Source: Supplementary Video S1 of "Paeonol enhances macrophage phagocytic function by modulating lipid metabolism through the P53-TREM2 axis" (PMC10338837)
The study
The authors use the mouse macrophage line RAW264.7 to ask how three days of lipopolysaccharide (LPS), with or without the plant compound paeonol, affects phagocytosis and lipid metabolism, and whether P53 and TREM2 are involved.

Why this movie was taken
It is the control for the live phagocytosis assay, showing cells given neither LPS nor paeonol. Fluorescent zymosan (yeast-derived) bioparticles were added to the dish and filming began immediately on a laser scanning confocal microscope with 5% CO2. Single panel: grey is the transmitted-light view, with a faint green overlay. The bioparticles are the only green label described (pHrodo Green zymosan in a later figure); the paper does not explain the diffuse green over some cells. Methods: one image every 5 s for 30 min, matching the 360 frames. No clock or scale bar.

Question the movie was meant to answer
How do untreated macrophages behave, in shape, movement and handling of particles, when zymosan bioparticles are added?

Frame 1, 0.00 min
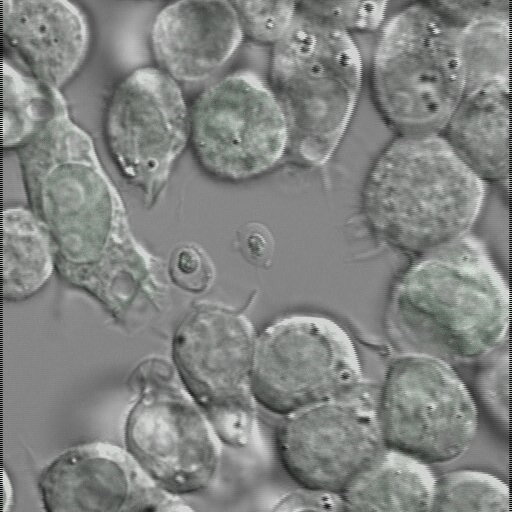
These are RAW264.7 mouse macrophages, whose work is to find, engulf and digest particles. Zymosan is yeast cell wall, rich in β-glucan and mannan; in other work, its uptake involves Dectin-1, the mannose receptor, complement receptor 3 and TLR2/6 (PMC4502309). Actin then pushes membrane around the particle, and the resulting phagosome acidifies as it fuses with endosomes and lysosomes. A pHrodo label would brighten during that last step, so binding, engulfment and acidification could be told apart. Without LPS or paeonol, this dish tests the cells' baseline capacity.

The cells start in mixed states. Most are rounded and packed in contact, some with fine filopodia or retraction fibres at their free edges. One elongated, well-spread cell, with a large nucleus containing prominent nucleoli and a vacuole near its tip, extends a ragged, spiky margin into the open space. Just beyond that margin lie two small bodies with granular cores and thin envelopes. Their cores are about the right size for zymosan relative to the cells and already carry a faint signal in the label channel while outside any cell, clearest in the nearer body. That fits labelled zymosan, although yeast autofluorescence could also give it; the envelopes could equally belong to cell fragments holding particles. Several cells already contain refractile granules, possibly lipid droplets or earlier cargo. No compartment stands out as a bright, acidified phagosome. The diffuse signal over some cells fills the nucleus, spares nucleoli and vacuoles, and differs about three- to fourfold between cells, as a soluble fluorophore would; its source is unknown, and it is not evidence of uptake.

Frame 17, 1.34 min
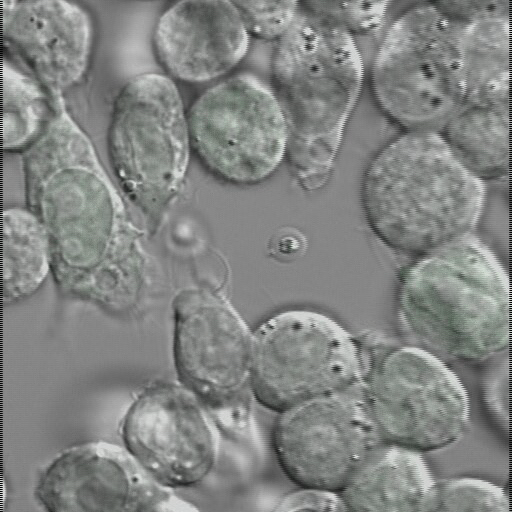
The macrophages are sampling their surroundings with fast, thin membrane sheets, but none has yet engulfed a particle. The cell below the nearer body throws out a broad, curved veil that reaches toward it within about a minute. The body then shifts slightly and blurs, so it has left the focal plane. The veil may have lifted it, but contact is not clear and wrapping is not shown. From above, another cell's tapered tip also advances toward it.

An upper cell unfurls a lobed ruffle that folds back into small rings at its narrowing tip. This suggests macropinocytosis, probably driven by Rac and Arp2/3 actin, though sealing cannot be seen. A ruffle on a lower cell collapses, and the spread cell's spiky margin smooths as its vacuole shrinks.

The second body drifts untouched, so it is not firmly attached. The nearer body's envelope changes shape, unlike stiff yeast wall, which favours membrane around a core over bare zymosan. No acidified compartment brightens.

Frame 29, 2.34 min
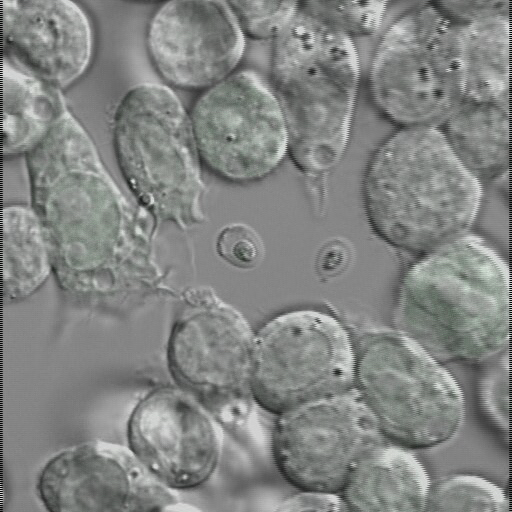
The macrophages are still probing without capturing anything. The lower cell's veil falls back within about 20 s and crumples into a small ruffle, while the body it reached toward drifts away and returns to focus. Both bodies travel a similar distance in the same direction, so moving medium probably carries them; this weakens my suggestion that the veil lifted one. The nearer body now shows a core set to one side of a thin envelope, again favouring a membrane-bound fragment over bare zymosan.

The oval cell's tapered tip fans into a broad, spiked front, probably as branched actin spreads its edge. The spread cell extends a thin sheet and a strand toward the lower cell's ruffle, though contact is uncertain. The upper cell's lobed ruffle collapses into a thin tail, leaving a round vacuole just inside. That fits a macropinosome, but the ring was already there, so its origin is unproven. No compartment brightens.

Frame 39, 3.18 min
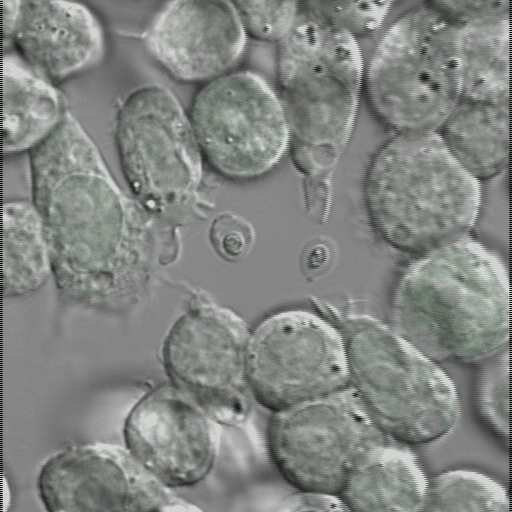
The macrophages keep remodelling actin-rich edges, but capture nothing. The oval cell's broad, spiked front narrows into a compact lobe with short fingers, while the sheet below it curls into a hooked process hanging from that lobe. This makes the oval cell the likelier owner of the sheet I assigned to the spread cell. Local loss of adhesion or branched actin could explain the folding. The spread cell's pointed margin meanwhile withdraws from the lower cell.

The upper cell's thin tail reopens into a folded ruffle within about 50 s, while its vacuole barely changes, so maturation of a macropinosome is not shown. In the lower cluster, another oval cell advances behind a thin veil beside stacked ruffles.

The nearer body now lies close to the oval cell's fingers, but both bodies have again shifted the same way, so drift explains the approach better than pulling. No compartment brightens; diffuse signal in the oval cell's lobe is not evidence of acidified cargo.

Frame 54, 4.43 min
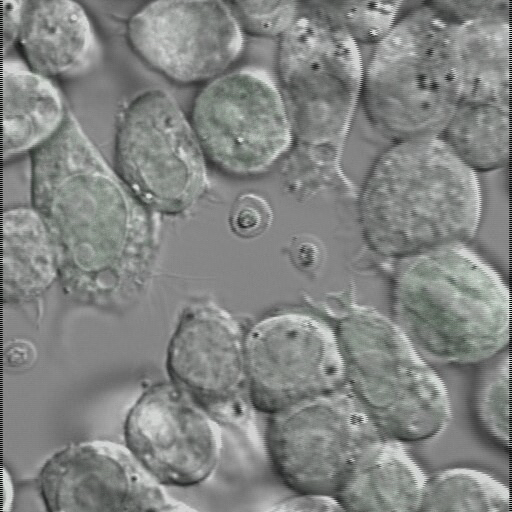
The macrophages continue to trade one protrusion for another without capturing a particle. The oval cell withdraws its fingered lobe within about 40 s, leaving a smooth end with short fibres; the hooked process disappears too, consistent with disassembling actin and lost adhesion. The upper cell does the opposite: its thin tail first unfurls a ruffle, then its neck widens into a broad, spiked foot. Its vacuole remains inside, so maturation is still unproven. The elongated cell in the lower cluster keeps one stiff spike while neighbouring membrane folds into a small cup, with no particle visible in it. A round vacuole becomes clear near the spread cell's tip; its source is unseen.

The two bodies now move separately, so uniform drift is not enough; local flow or Brownian motion may contribute. The nearer body's core looks centred, and tumbling could explain this, weakening my case for flexible membrane. A third, similar body enters near the spread cell, making a common particle type, possibly zymosan, more plausible. No compartment brightens.

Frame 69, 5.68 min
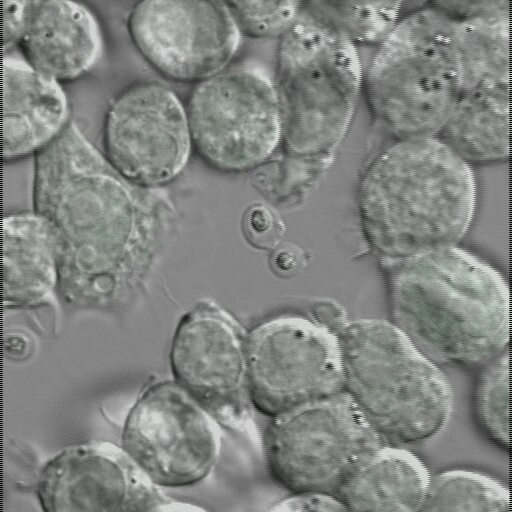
The macrophages are redistributing their adhesion and membrane, but still capture nothing. The oval cell, having lost its lobe, now rounds up and pulls its lower end off the spread cell, mostly in the last 25 s; actomyosin tension acting on weakened attachments probably drives this. The spread cell pushes a spiky, ruffled margin into the vacated space.

The upper cell's foot swings toward its round neighbour, narrows, then fans into a thin, folded veil near the bodies. Its vacuole is no longer clear, but shrinkage, fusion and loss of focus cannot be separated. In the lower cluster, the spike disappears and the cup rounds into a lobe that persists; no particle is visible inside, and sealing is unproven.

The two bodies drift together until their envelopes touch. The nearer one becomes angular and elongated around an off-centre core, which tumbling alone explains poorly, so flexible membrane regains support. No compartment brightens.

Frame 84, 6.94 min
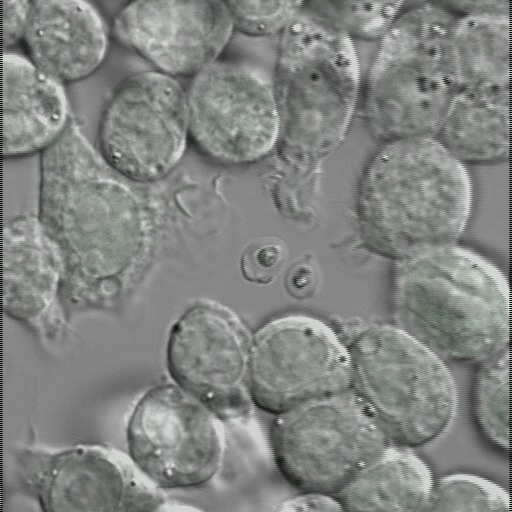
The macrophages spread into open space, but still capture nothing. The spread cell keeps extending its thin sheet beyond the oval cell: a spiky ruffle at the base sharpens over the minute into curved ridges well ahead of the thick cell body. These are probably actin-rich folds where a poorly attached front lifts; the oval cell could own some of this membrane. The spread cell's left-hand neighbour gathers its fine fibres into a broad, ragged foot, while the upper cell's veil contracts into a narrow, fringed one.

In the lower cluster, the lobe flattens away, and a round vacuole becomes clear nearby inside the elongated cell by about 6.5 min. That order fits macropinocytosis, but closure was not seen and focus could have revealed an existing vacuole.

The two bodies separate, so their contact was not stable adhesion. The nearer one's wavy envelope stands off its eccentric core, again favouring flexible membrane. The third body drifts out uncaptured, and no compartment brightens.

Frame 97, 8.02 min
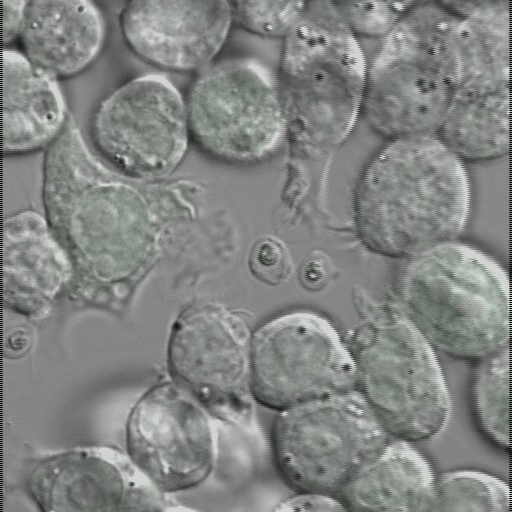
The macrophages keep relocating their active edges, and still none captures a particle. The elongated cell in the lower cluster grows short spikes at its upper end from about 7.1 min, then extends them as a jagged, leaf-like sheet, probably by branched and bundled actin. Its vacuole persists beside this front without clear enlargement, so it is a stable compartment, though still of unproven origin.

The spread cell's distant ridges fade, and a curled fold then forms continuous with its own margin, strengthening its claim to that sheet. More round vacuoles are visible near its tip. Its left-hand neighbour withdraws its foot and rounds up. The upper cell broadens its thin extension toward the round neighbour's fibres; a ring reappears in its neck, so focus may explain the earlier loss of its vacuole.

A small projection swings around the second body, showing free tumbling rather than attachment. A similar body, possibly the third one returning, comes in below the spread cell's neighbour as the foot withdraws, uncaptured. No compartment brightens.

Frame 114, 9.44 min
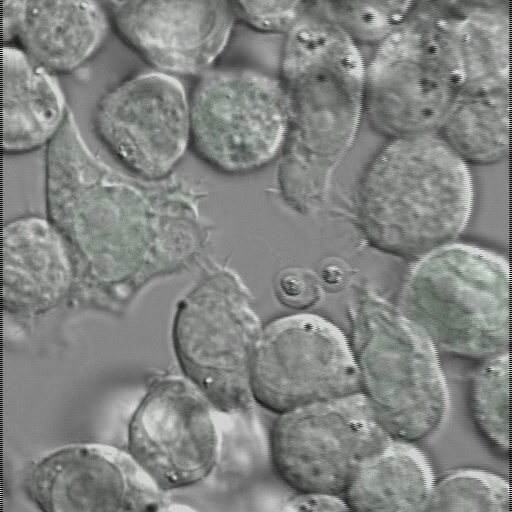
The macrophages turn thin exploratory membrane back into thicker cytoplasm, and still none captures a particle. At the far edge of the spread cell's sheet, a sharp fold rises by 8.3 min. The sheet behind it then draws back over the next minute into a compact, granular lobe beside the nucleus, probably through weak adhesion and actomyosin pull. No particle entered this lobe, so it should not be mistaken for a phagosome. The lower cell, which threw out the early veil, meanwhile sends up a strand that appears to meet the fold, then elongates toward the spread cell, renewing the link these two cells seemed to make at about 2.3 min.

The upper cell's ruffled extension fills into a blunt, short-spiked lobe, as cytoplasm probably flows in. The elongated cell's leaf-like front narrows to a hooked process, then widens into a jagged point near the second body. Its vacuole is no longer clear, and fusion or focus could explain that.

The two bodies draw close again without visible wrapping. The one below the spread cell's neighbour blurs from about 8.8 min but stays close under that cell, so it has left the focal plane rather than drifted away. No compartment brightens.

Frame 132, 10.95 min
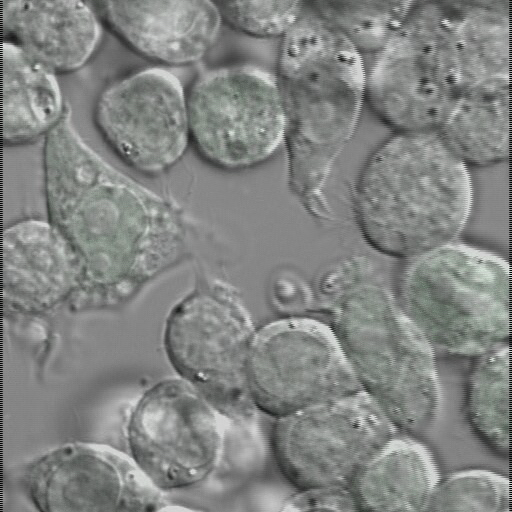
The elongated cell of the lower cluster now makes the most convincing approach to a particle so far. From about 10.2 min its jagged front broadens and advances; by 10.95 min a thin, granular lobe meets or overlaps the second body, and a slender process beneath reaches toward the nearer one. Actin-driven spreading probably closed the gap. The second body blurs where they meet, so contact, partial wrapping and mere overlap in depth remain possible; no cup encloses it and no compartment brightens.

Elsewhere, cells are tightening. The spread cell pulls in its spiky margin and flattens its granular lobe, leaving taut, straight edges and fine fibres that run to the oval cell above, as actomyosin tension on a few remaining attachments would. The lower cell rounds but keeps its strand toward the spread cell. The left-hand neighbour grows a ragged process beside the blurred body beneath it, without clear wrapping. The upper cell's lobe tapers, and its tip curls into a loop toward the round neighbour's fibres by 10.45 min, then folds up with nothing visible inside.

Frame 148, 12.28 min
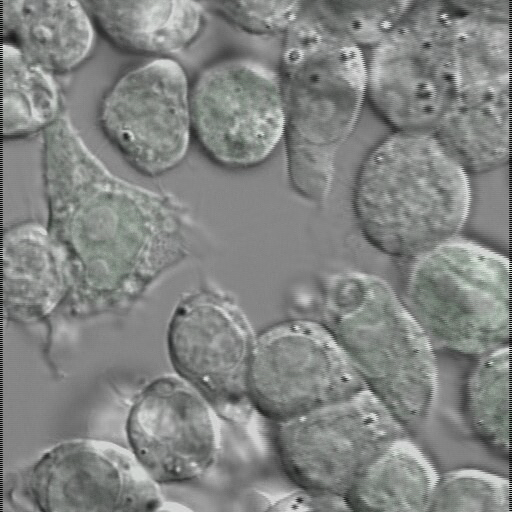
The elongated cell makes the first convincing phagocytic capture. Its jagged sheet gathers into a lip that arches over the second body from 11.2 to 11.4 min, and by 11.6 min thin membrane surrounds the body on its visible sides. The cell end then rounds up, and the body stays seated in it as a granular ring, where previously it tumbled freely. Branched actin probably pushed the lip outward while receptor binding held the cargo, with contraction then drawing the front in. This makes simple overlap in depth unlikely. A sealed phagosome is not proven, because closure above or below the focal plane cannot be seen, and the cargo could still be a cell fragment. It does not brighten, so acidification is not shown.

The slender process beneath folds back as the cup forms, while the nearer body blurs beside it, uncaptured. The upper cell resorbs its folded tip into a smoother, blunt lobe. The spread cell's left-hand neighbour holds its long, thin process, and the blurred body beside it appears on the other side of that process by about 11.8 min, so it was not firmly held.

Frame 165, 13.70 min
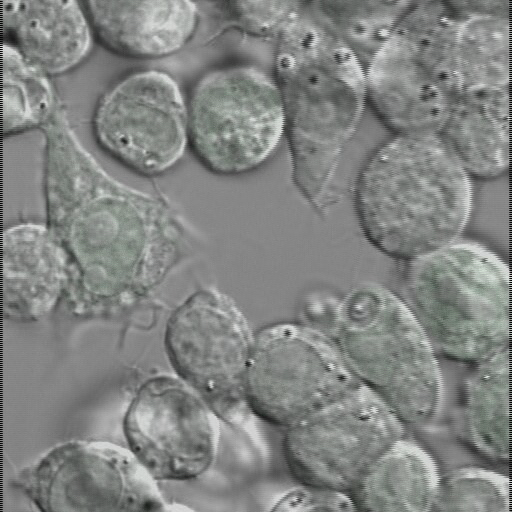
The elongated cell has most likely completed engulfment. Its cargo moves from a seat at the rim into the cytoplasm, and by about 12.8 min it lies in a round compartment with cytoplasm on its visible sides, under a smooth, domed cell pole with no remaining lip or ruffle. That sequence fits phagosome closure, followed by dismantling of the actin cup and tightening of the cortex. From the first arching lip, it took roughly a minute and a half. Closure above or below this plane remains unseen. Nested rings around the core probably combine the cargo's envelope with the phagosome membrane. The central granule sharpens by 13.45 min, but rotation or focus could explain this, so it does not show digestion. The compartment does not brighten, and in the label channel it is darker than the cytoplasm around it, so acidification is not shown.

The nearer body stays beside the pole, outside and out of focus; whether membrane tethers it is unclear. Meanwhile, the upper cell extends a pointed tip with a small spiky ruffle. The long process of the spread cell's neighbour fades along with the blurred body beside it, and loss of focus cannot be told from uptake. A looped strand appears between the spread cell and the lower cell.

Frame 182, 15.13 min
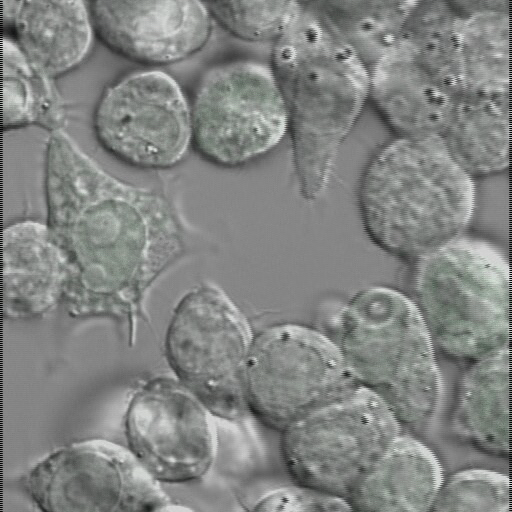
The elongated cell keeps its captured cargo and settles it deeper inside. The compartment moves away from the cell's flank, and by 15.13 min a wider band of cytoplasm separates them, which strengthens the case for a closed phagosome. Its nested rings simplify into a slightly tighter ring around a smoother core. Loss of fluid and membrane from a new phagosome could do this, but rotation or focus could too, so digestion is not shown. It still does not brighten. The cell broadens around the cargo and indents along its lower flank, probably through cortical contraction.

The nearer body stays against this pole, blurred, as a small bump of cell margin forms beside it from about 14.4 min. Lasting association after so much drifting suggests tethering, but no cup is visible.

Elsewhere, the upper cell loses its spiky tip and tapers to a blunt finger with fine side fibres. The spread cell's looped strand disappears, and a straight, stiff spike grows from its lower margin after about 14.6 min, probably built from bundled actin, between taut concave edges.

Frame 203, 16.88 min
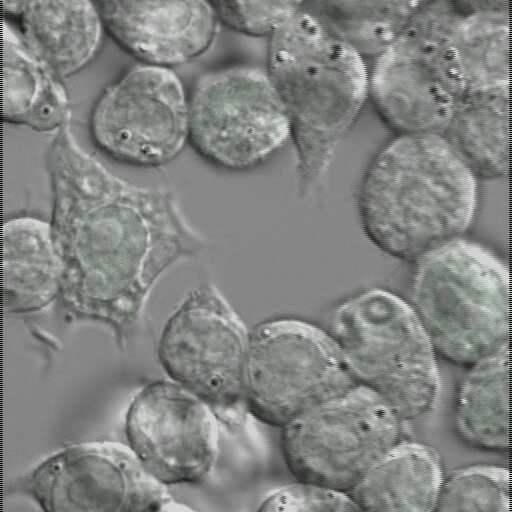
The elongated cell now appears to be drawing in its second cargo. The nearer body, tethered beside the pole since its companion was captured, shows less and less outside the cell from about 15.7 min. By 16.88 min no free outline remains, and the cell margin bulges smoothly where it sat. Receptor-held membrane advancing around it would explain this, but no cup or separate compartment is visible, so the body may instead have slid above or below the cell. The first phagosome keeps its place and size without brightening, so it is stable cargo with no evidence of acidification.

The spread cell's spike proves to be the border of a thin sheet: by 16.04 min a curved edge runs from the side margin to the spike's tip. The edge then folds and collapses within about 50 s, leaving a stub, probably through lost adhesion. A separate ridge sharpens at its lower left, where thin membrane probably folds upward. The upper cell's finger narrows to a ragged point.

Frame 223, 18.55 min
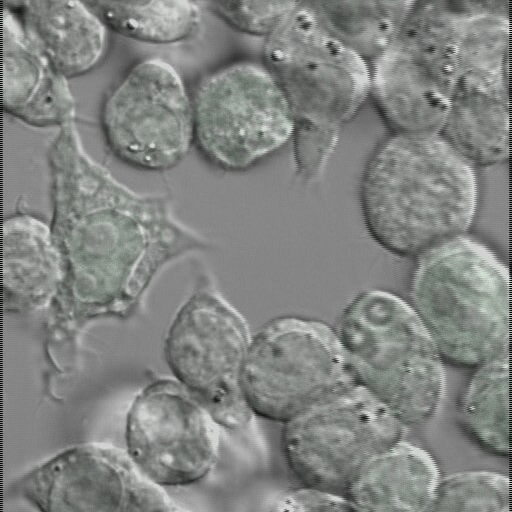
The elongated cell probably now holds two cargoes. Beside the first phagosome, which keeps its rings and position, a second round outline becomes clear from about 17.1 to 17.7 min, near where the tethered body had disappeared. This favours engulfment over the body sliding above or below the cell, although the cup was never seen and focus could have revealed an older vacuole. Neither compartment brightens, so acidification remains unshown.

The spread cell opens a new front. Its detached-looking ridge becomes a folded loop joined to the cell by 17.7 min, so it was probably the edge of a faint sheet. Granular cytoplasm then fills the base while curved folds persist ahead, and the earlier spike's stub disappears. The lower cell raises a small hooked process that settles into a pointed tip toward the spread cell. The upper cell instead constricts at the neck of its finger as its body rounds, probably through actomyosin contraction.

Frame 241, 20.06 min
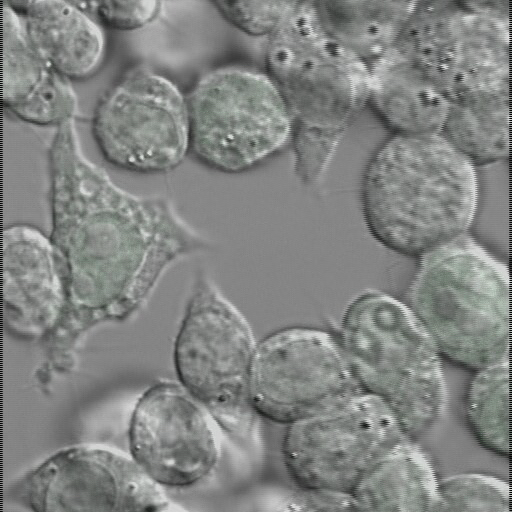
The elongated cell holds its captured cargo steadily. Both round compartments keep their spacing and shift slightly together, and the second stays distinct, which makes a passing focus effect less likely. That supports a second uptake without proving its origin. Neither brightens, so about seven minutes after the first apparent closure there is still no sign of acidification.

The spread cell gives up its newest front. The curved folds swing and hook until about 19.55 min, then crumple within some 15 s into knobbly lumps on a short stalk, probably because the sheet lost adhesion and its actin network collapsed.

The upper cell's pinched finger widens at its base into a triangular, straight-edged wedge by about 19 min, so the constriction I noted was transient. The oval cell, which had become pear-shaped, shortens and rounds, probably by cortical contraction, while refractile granules shuffle within the cytoplasm below its nucleus. These granules were already inside, so they are not new uptake. The lower cell draws its tip into a slimmer point.

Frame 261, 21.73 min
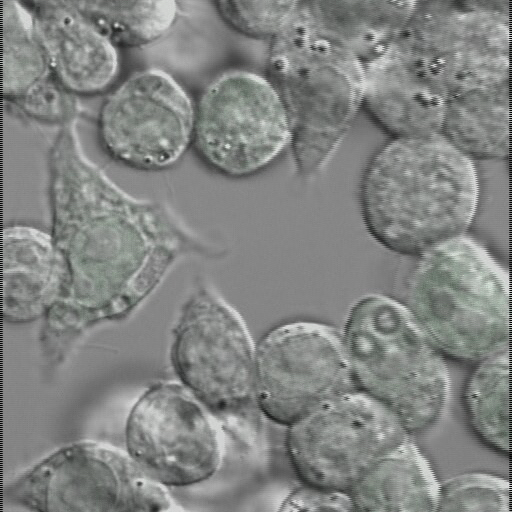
The macrophages are loosening contacts and reshaping their edges, with no new capture. The oval cell, now round, comes apart from its round neighbour: their touching margins pull into a brief angular point by 21.14 min, and a gap opens by 21.48 min. Cortical tension probably overcame a weak adhesion, although thin fibres still link it to the spread cell. Refractile granules beneath its nucleus regroup along the cell edge, flipping between bright and dark as they change depth. They behave like mobile lipid droplets or older vesicles, and a larger granule there could be a cluster rather than fused cargo.

The spread cell recovers the collapsed lumps as a tapered, ragged foot within about a minute, so that membrane was recycled rather than shed. From its opposite corner a thin, hooked strand grows after 21.14 min, probably a narrow fold of actin-rich membrane.

The elongated cell keeps both compartments ringed and in place. The second's dark rim, faint at 20.06 min, becomes clearer around a bright, granular core, which a small change of focus could explain. Neither gains label signal.

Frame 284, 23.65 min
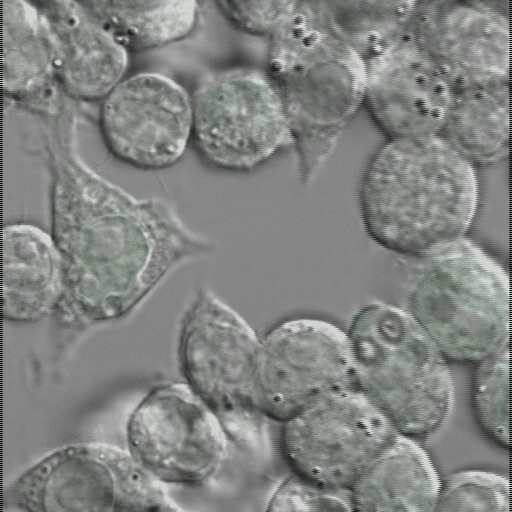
The elongated cell still holds both cargoes as separate compartments. The second keeps a steady dark rim around its bright core, with no sign of breaking up. The first keeps its ring, though its core now looks narrow, as a tumbling particle could. Nearly eleven minutes after apparent closure, neither gains label signal, so acidification remains unshown.

The spread cell, meanwhile, thins its edges. Its hooked strand curls at the tip by 22.4 min, then draws back into a short, straight taper, probably as its actin fold collapses under tension. The foot I described as recovered gives way to a faint sheet with separate-looking ridges beyond it; these may be its lifted edge, but shedding is not excluded. Thick cytoplasm also leaves the cell's upper end, leaving a translucent stalk.

The lower cell loses its fringe and presses more broadly against its round neighbour. No new capture occurs.

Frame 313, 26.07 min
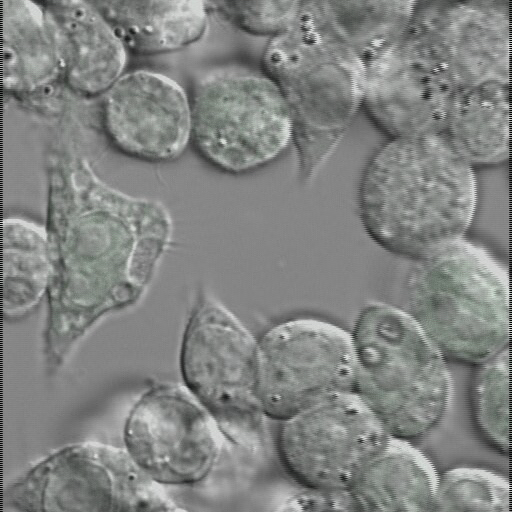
The spread cell lets go of its most extended edge and shifts its cytoplasm elsewhere. Its side taper holds until about 24.5 min, then is gone within some 25 s, leaving a blunt, granular lobe fringed with fine, straight fibres. That slow hold and abrupt release fit an adhesion giving way under actomyosin tension; the fringe could be retraction fibres or new filopodia. The cell's lower foot meanwhile thickens from a faint sheet into a solid, pointed process by 24.9 min, and the ridges beyond it are no longer separate. That makes shedding, which I had left open, less likely than recovery of a lifted edge. A granular patch beside the nucleus persists, and a round vacuole near the lower margin sharpens, though focus may explain that.

The elongated cell still holds both ringed cargoes in place. Neither gains label signal about 13 minutes after the first apparent closure: retention is clear, acidification is not. In the spread cell's left-hand neighbour, a dark-rimmed round compartment with a pale centre becomes visible by about 24.2 min. No entry was seen, so older cargo or a vacuole moving into focus would look the same.

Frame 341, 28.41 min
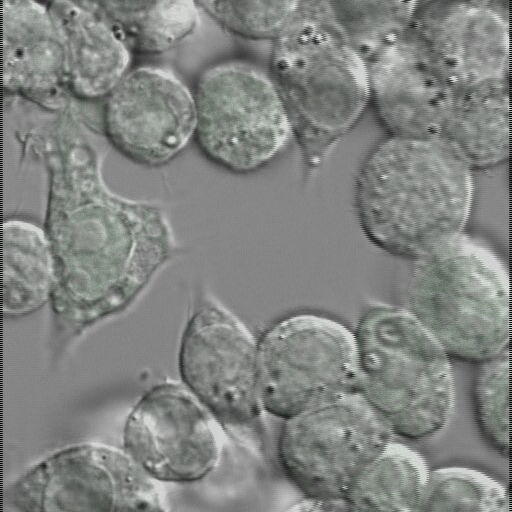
The spread cell reverses the polarity of its cytoplasm. Its lower foot, a solid point at 26.07 min, empties back into the body and leaves only a faint sheet, while the upper end, which I had described as a translucent stalk, refills into a blunt, granular finger with round vacuoles. Actomyosin contraction at one end, pushing fluid cytoplasm toward the other, could do this. The fringe on its side lobe shrinks to a single fine point, and the vacuole at its lower margin is no longer distinct, which focus could explain. Beside the upper end, thin, hooked strands sharpen by about 28 min; they may be folded membrane or retraction fibres, and could belong to either adjoining cell.

A bright granule appears at the upper cell's tapered tip by 28.41 min, but bound particle and internal granule cannot be told apart.

The elongated cell still keeps both cargoes in separate rings. More than 15 minutes after the first apparent closure, neither gains label signal, so retention is well supported and acidification remains unshown.

